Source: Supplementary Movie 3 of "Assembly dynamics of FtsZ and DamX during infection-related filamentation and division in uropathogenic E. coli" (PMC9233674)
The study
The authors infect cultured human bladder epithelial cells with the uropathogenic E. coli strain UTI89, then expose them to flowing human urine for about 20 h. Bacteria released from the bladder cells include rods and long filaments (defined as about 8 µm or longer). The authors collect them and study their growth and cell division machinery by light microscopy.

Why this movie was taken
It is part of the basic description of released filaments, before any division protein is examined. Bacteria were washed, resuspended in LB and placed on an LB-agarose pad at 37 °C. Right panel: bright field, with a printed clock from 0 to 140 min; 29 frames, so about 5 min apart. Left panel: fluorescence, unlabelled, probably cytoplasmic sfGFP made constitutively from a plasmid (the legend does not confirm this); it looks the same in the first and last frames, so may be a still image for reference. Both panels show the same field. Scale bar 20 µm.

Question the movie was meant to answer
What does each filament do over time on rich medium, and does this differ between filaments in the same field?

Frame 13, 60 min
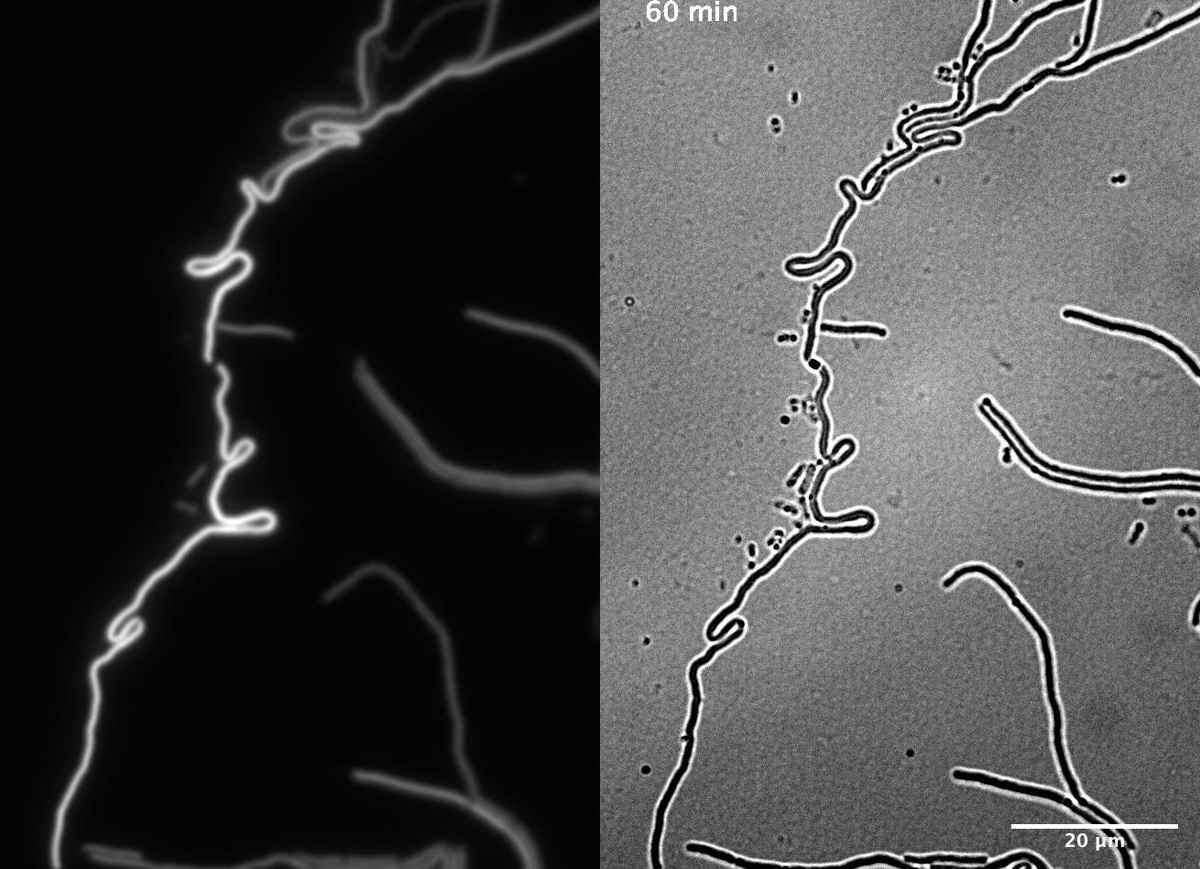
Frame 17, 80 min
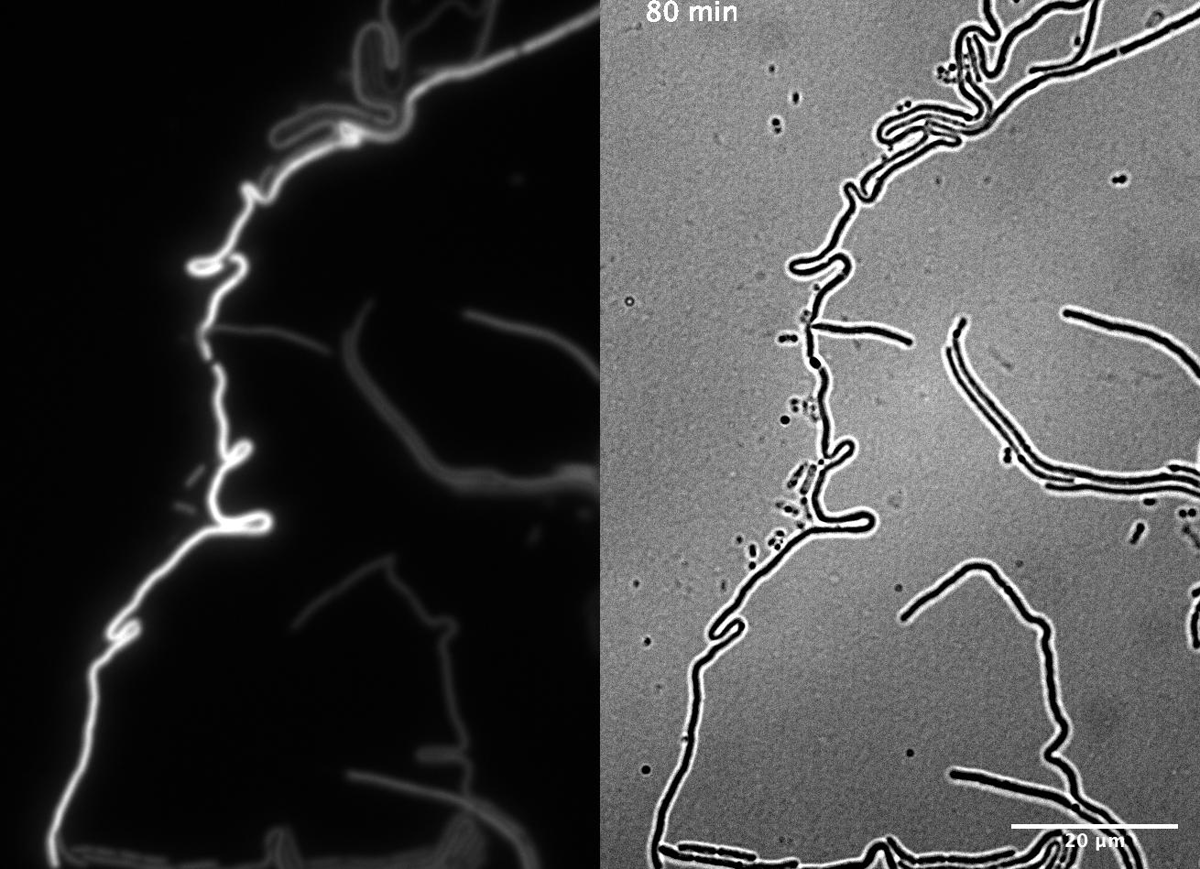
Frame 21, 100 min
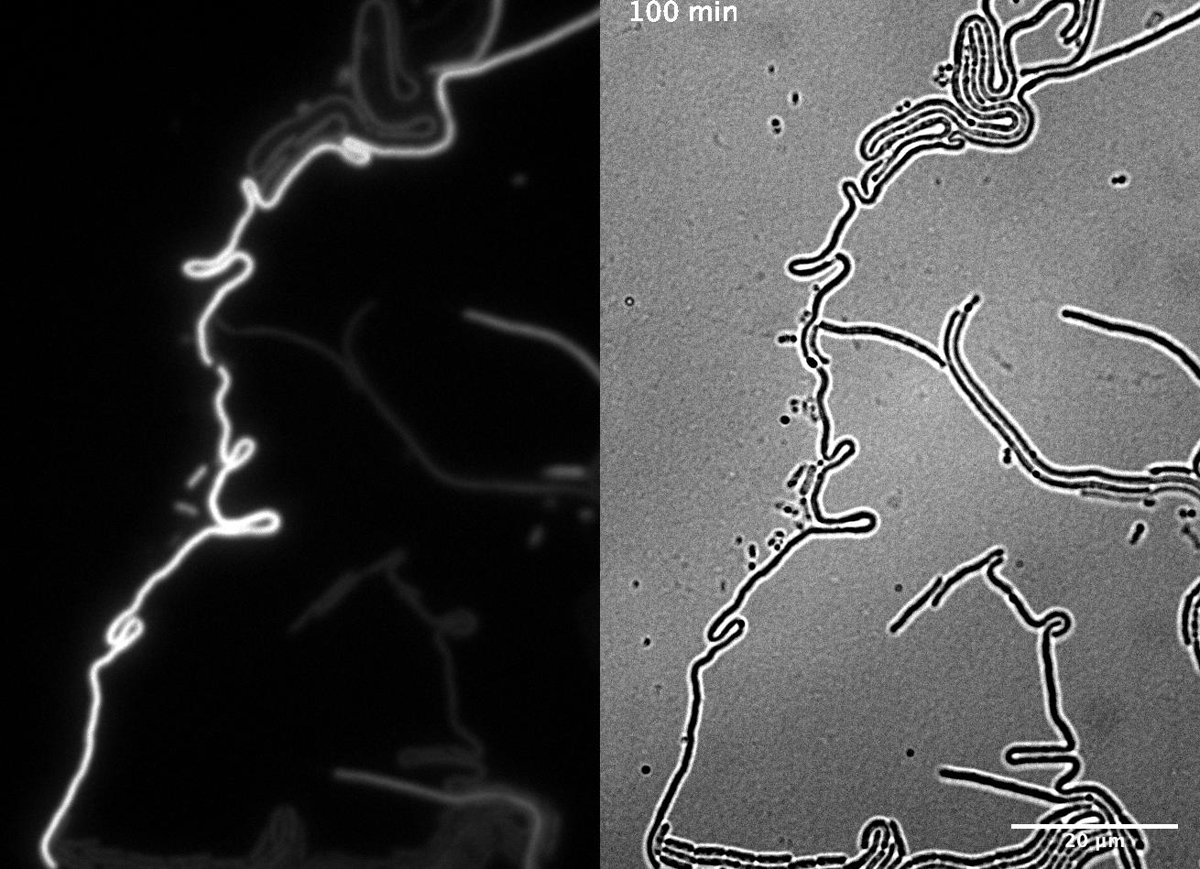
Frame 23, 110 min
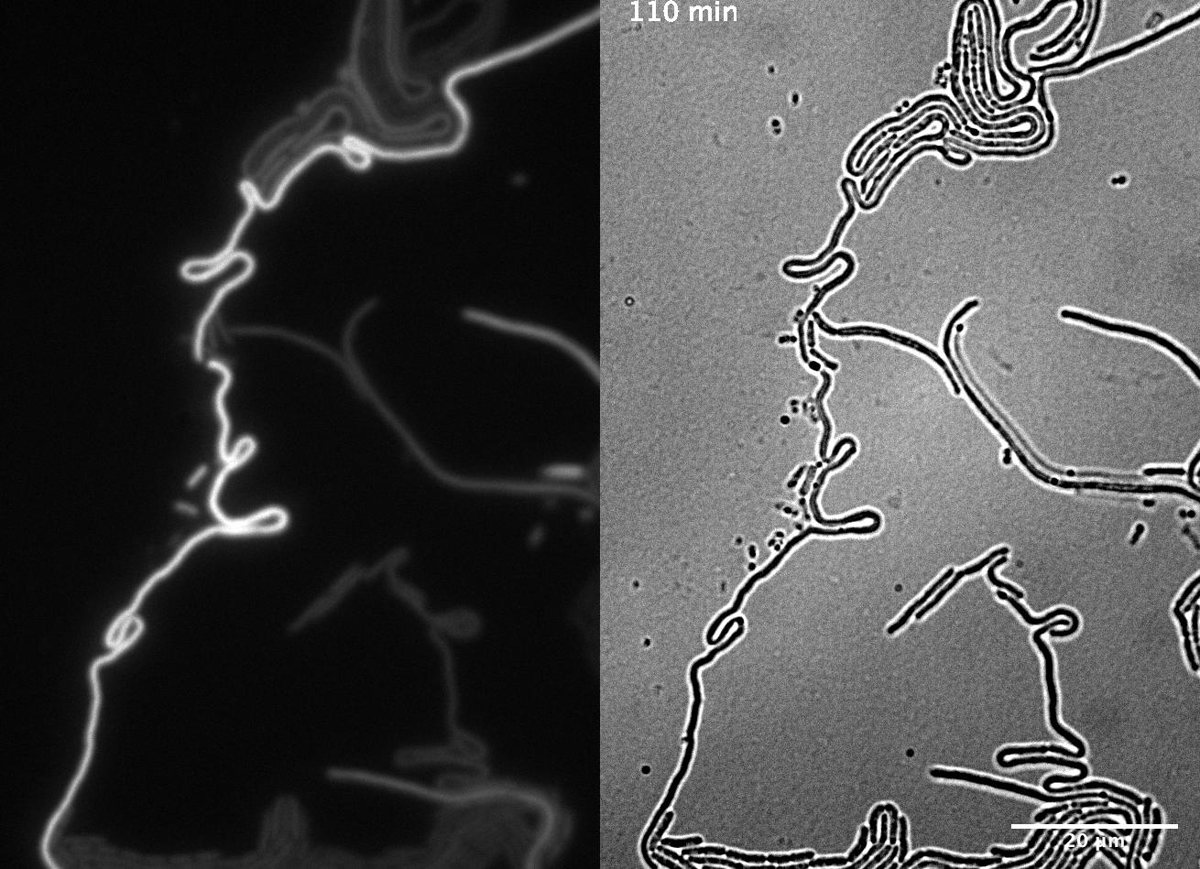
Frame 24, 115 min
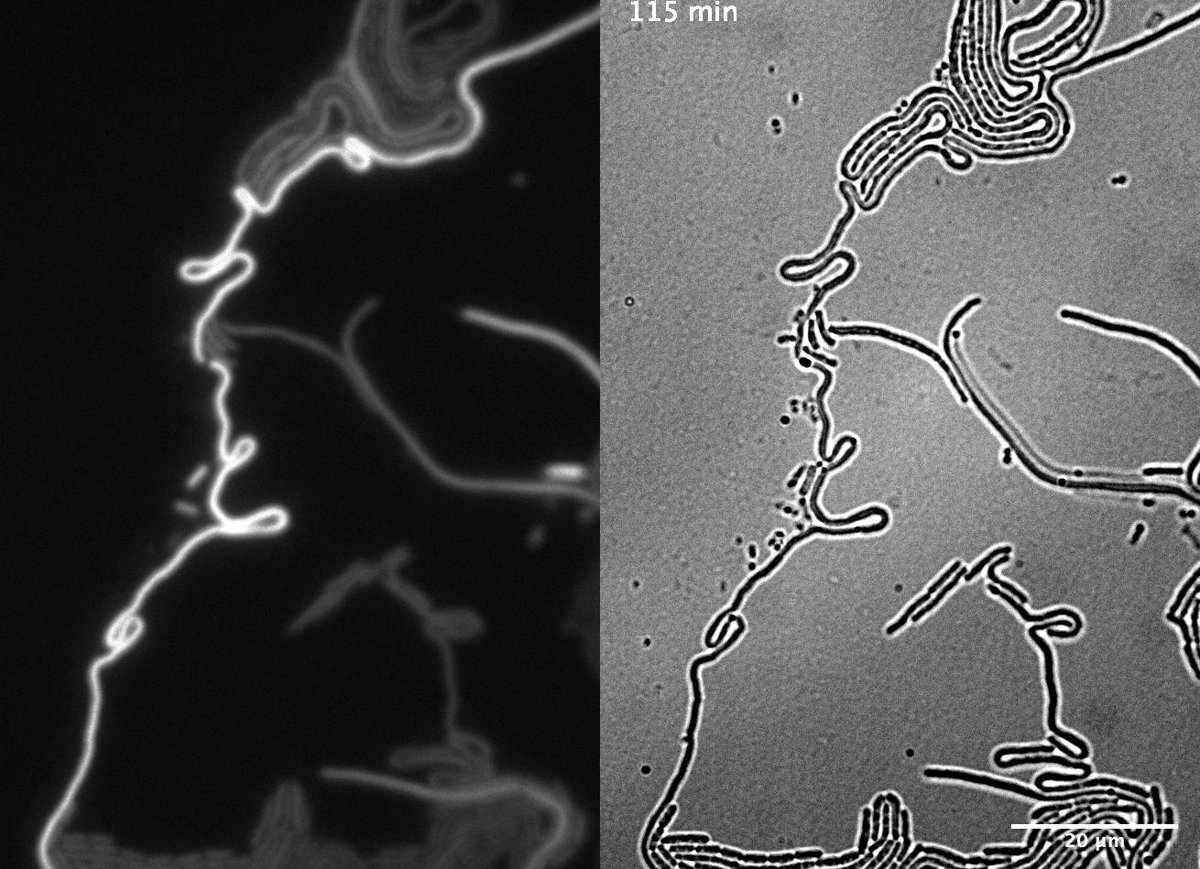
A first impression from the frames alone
Reversible gap in the cytoplasm without any change of medium. Seen: the reporter is continuous around the hairpin before 75 min, shows a notch or break at its inner bend from about 80 to 95 min, and is continuous again by 100 min without separated ends. The folds are tighter and thinner while the gap is open. Established: cytoplasm can retract from the wall when turgor drops, and a completed septum should not refill. Inference: this may be a spontaneous plasmolysis-like episode with later recovery, perhaps from transient membrane leakage at a sharply bent site. It comes about 50 min before the same cell empties, so it could be an early sign of fatal envelope damage.

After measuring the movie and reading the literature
Stalled bacterial filament contracts, gaps, and refills
In one very long bacterial filament that had stopped growing, a bent stretch suddenly shortened by about a tenth, a gap opened in its contents and closed again within half an hour, and the stretch shortened a second time just before that half of the filament dimmed.

The gap is real: one site, one long chain, one movie. What it means is less certain than my first draft said.

The chain folds as it grows until about 50 min, then stalls. Between 75 and 80 min on the bright-field clock its upper hairpin shortens in one step, from 67.8 to 61.7 px. A break then opens at the inner bend: fluorescence falls to 0.34 of the path median and the dark signal in bright field disappears. By 105-115 min the gap has closed and the hairpin is longer than before. At 125-130 min it shortens again. In the last unique fluorescence image the upper half is about 30-45% dimmer and the lower half is not. The fluorescence panel runs one to two frames ahead of bright field and ends on the time-zero image; once realigned, the gap appears in both channels together.

A general refocus does not explain it well. Isolated debris is steady and 4 of 4 neighbouring filaments change width by at most 1.4%. But the focus tests lack a positive control, and one measurement goes against shrinkage: bright-field width falls 6-10% at four sites, while fluorescence width rises slightly. A chain lifted or tilted locally would do that. I have therefore dropped the volume estimate.

The lower half is weaker evidence too. Its bright-field width falls, but its loop tips hardly move at the first step; only in the later recovery and second event does its large loop extend and fall back. No clear gap was seen there.

Contraction of the cytoplasm with refilling is the best account, about 60%. It resembles the shrinkage and recovery of E. coli after an imposed osmotic shock (PMC3325977), but the Methods passages read here describe no medium change. Turgor loss is inferred. The gap could instead be an unseen septum whose two sides parted, and a neighbouring filament pressing on the chain at that moment may have helped.

Leakage is untested. Chain brightness relative to a nearby rod falls by about half as the chain recovers, which could be lost GFP, or scaling and clipping. Nothing places a leak at the bend. That the gap predicts death rests on one case.

None of four other movies gave a clear repeat; one single-frame dip in SM2 is unresolved. The source passages and Fig. 1 do not report the episode; three supplementary figures were not viewed. I rate it a new case of a known kind, to be tested with z-stacks, a membrane dye and propidium iodide.

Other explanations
1) Chain tilting or shifting out of focus: about 20%. For: fluorescence widens while bright field narrows, the left loop blurs, bright-field contrast goes from hollow to solid. It could account for much of the width and darkness change. Against: isolated debris and 4 of 4 neighbours are steady, and the bright-field hairpin stays crisp while shorter.
2) An unresolved septum, with two cytoplasms pulling apart and abutting again: about 25% for the gap, compatible with contraction. For: blunt end in bright field. Against: fluorescence dip before the episode is small; both sides dim in the same last interval. Not decisive.
3) The contacting filament displacing or folding the hairpin: about 15% alone. For: it presses on the chain at the same time. Against: two shortening events and re-extension beyond the first length. The argument from lower-half narrowing is weakened by a check.
4) Pad osmolality change: about 5-10%. Against: 4 of 4 neighbours steady in width; their lengths were hardly tested (one tip, 461.4 to 462.7).
5) Light damage or membrane leakage in the bright chain: untested.

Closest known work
Nearest opened: PMC3325977 (abstract and passages). E. coli cytoplasm shrinks on hyperosmotic shock and recovers, with a fast phase of 15-20 min. Same: reversible shrinkage followed by a cytoplasmic fluorescent protein. Differs: imposed shock and membrane dye. What is left as new: a similar-looking event in one stalled UPEC filament with no medium change described and steady neighbours.
PMC3869158 (passages): hypo-osmotic shock of E. coli; some cells leak GFP but stay phase dark, and lesions may reseal. Same: graded damage, possible partial recovery. Differs: imposed opposite shock, seconds.
Not opened, search openings only: PMC8418109 (cell length on pads around osmotic shock); PMC8386018 (plasmolysis at tips of envelope mutants, electron microscopy); PMC4981707 (DamX and UPEC filament reversal).

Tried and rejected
Duplicate or offset frames as the cause: real, but the gap is in both channels. A time-0 notch at the gap: by eye the segment is continuous then, and the visible notch lies upstream. Box-based widths failed on several boxes and were not used. A check crashed after frame 27; two of its chain regions gave no usable series and the lower-right filament's tip measure was clipped. Path tracing starts at slightly different points, so span is the firmer length. Width recovery is uneven: one lower-half site never returns (7.43 to 6.71, then 7.00, 6.80, 6.47). Debris figures in my first draft were misread and are corrected here. SM2 shortens slowly, 1539 to 1503 px, with no sustained step; SM1's middle filament lengthens and thickens before bursting.

